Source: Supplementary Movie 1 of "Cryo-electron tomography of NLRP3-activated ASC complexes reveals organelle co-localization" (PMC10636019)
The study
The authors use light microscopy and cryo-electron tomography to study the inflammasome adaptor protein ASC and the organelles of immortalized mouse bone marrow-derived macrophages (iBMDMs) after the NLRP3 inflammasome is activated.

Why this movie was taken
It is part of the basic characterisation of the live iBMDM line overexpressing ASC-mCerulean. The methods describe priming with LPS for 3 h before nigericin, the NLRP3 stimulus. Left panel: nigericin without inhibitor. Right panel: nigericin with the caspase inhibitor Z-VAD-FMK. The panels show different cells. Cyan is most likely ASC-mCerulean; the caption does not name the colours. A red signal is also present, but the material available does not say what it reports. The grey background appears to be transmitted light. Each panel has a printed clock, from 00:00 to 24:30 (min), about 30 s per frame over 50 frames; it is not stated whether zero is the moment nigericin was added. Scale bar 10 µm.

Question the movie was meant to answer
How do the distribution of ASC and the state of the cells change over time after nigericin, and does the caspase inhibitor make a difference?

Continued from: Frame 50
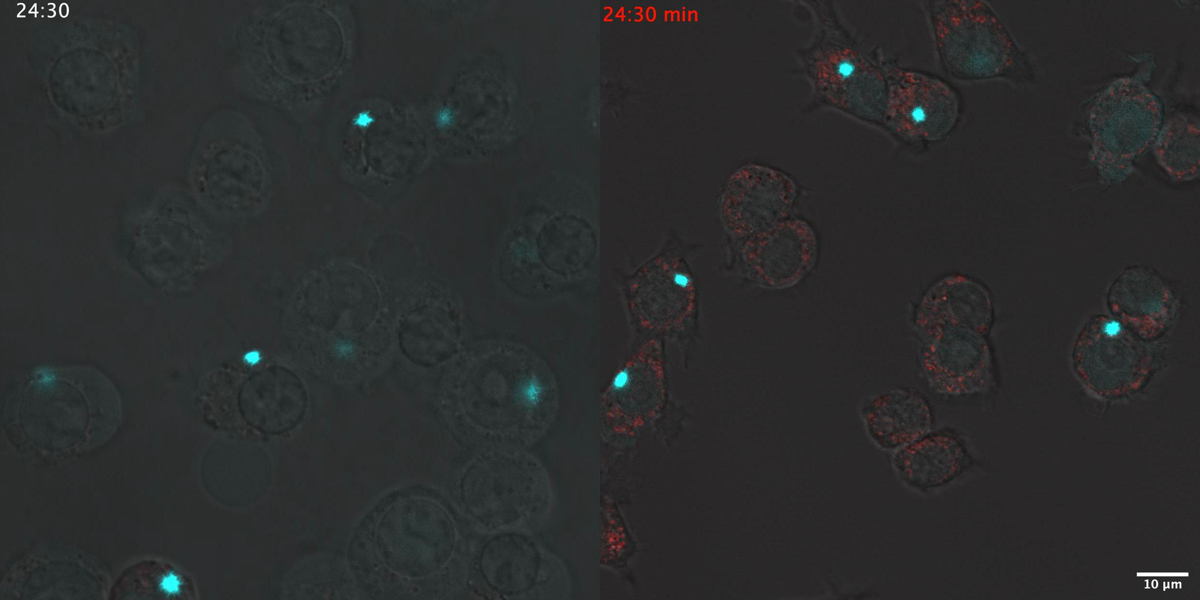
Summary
Primed macrophages hold ASC as a soluble pool; NLRP3 activation is known to seed its polymerisation into a speck, which activates caspase-1 and, through gasdermin pores, lysis. Here ASC-mCerulean stayed diffuse until 08:00, when the first uninhibited cell gained a focus and lost about two-thirds of its cytosolic haze within 30 s. More specks followed without inhibitor from 08:30–09:30 and with Z-VAD from 12:00, each cell converting within a minute or two at its own time. In both conditions the cytosol cleared first and nuclear haze drained over minutes, so a cytosolic seed probably takes cytosolic ASC first. Uninhibited cells turned ragged, swelled or bared their nuclear outlines, the first at 09:30 without a visible speck and speck-bearing cells from about 13:00. Most were inert remnants by 24:30, although several specks persisted. Speck-to-damage delays varied: about 3.5 min in the spindle-shaped cell, about 7 min in the leftmost and inner-edge cells. Z-VAD-treated cells condensed more specks at 15:30 and 18:00–18:30, yet kept their outlines and granules and extended spikes to the end.

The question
The movie answers partly. It clearly shows ASC going from haze (00:00, 04:30) to usually one speck per responding cell (13:30, 19:30) in both conditions, so ASC condensation does not require the caspase activity Z-VAD blocks. Cell state diverges: uninhibited cells are largely lysed by 19:30–24:30, while inhibited speck-bearing cells remain intact and motile, supporting caspase-dependent lysis. Specks came later with Z-VAD, but different cells, variable ASC levels and an undefined nigericin time prevent crediting the drug. One field each, no membrane-integrity dye and the 24:30 end leave prevention and delay unresolved.

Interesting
1. Nuclear haze outlasts cytosolic haze after a speck forms, with or without Z-VAD (chain cell, 08:00–12:30; right-hand pair, 13:30–19:30). In Z-VAD cells it halves over roughly three to five minutes while a speck-free neighbour stays steady, which argues against bleaching. Nuclear exit may limit recruitment; in other work, inflammatory activation moves ASC from nucleus to cytosol (PMC2887861). Moderately confident; out-of-focus light could contribute. Test with confocal stacks, a nuclear marker and export inhibition.

2. Several uninhibited cells break down without a visible speck. Two of them, the top-centre and bottom cells, first clear their cytosol while the nucleus stays hazy, as speck-forming cells do, so they probably hold out-of-plane specks (moderate confidence). The faint upper-left cell, the first to fail at 09:30, shows no clear sign of this; nigericin itself or a speck too weak to see could explain it (low confidence). Test with full-volume imaging, a membrane-impermeant dye, and ASC- or gasdermin D-deficient cells.

3. The granular label without inhibitor falls to about half by 04:30 and a quarter by 08:00, before most specks, but much less with Z-VAD. Organelle ion or potential changes might precede ASC assembly. Low confidence, since bleaching, loading or focus could explain it, although the bottom-edge cell's granules brighten again between about 12:00 and 18:30. Test with matched illumination, no-nigericin controls, and pH- or potential-independent organelle markers.

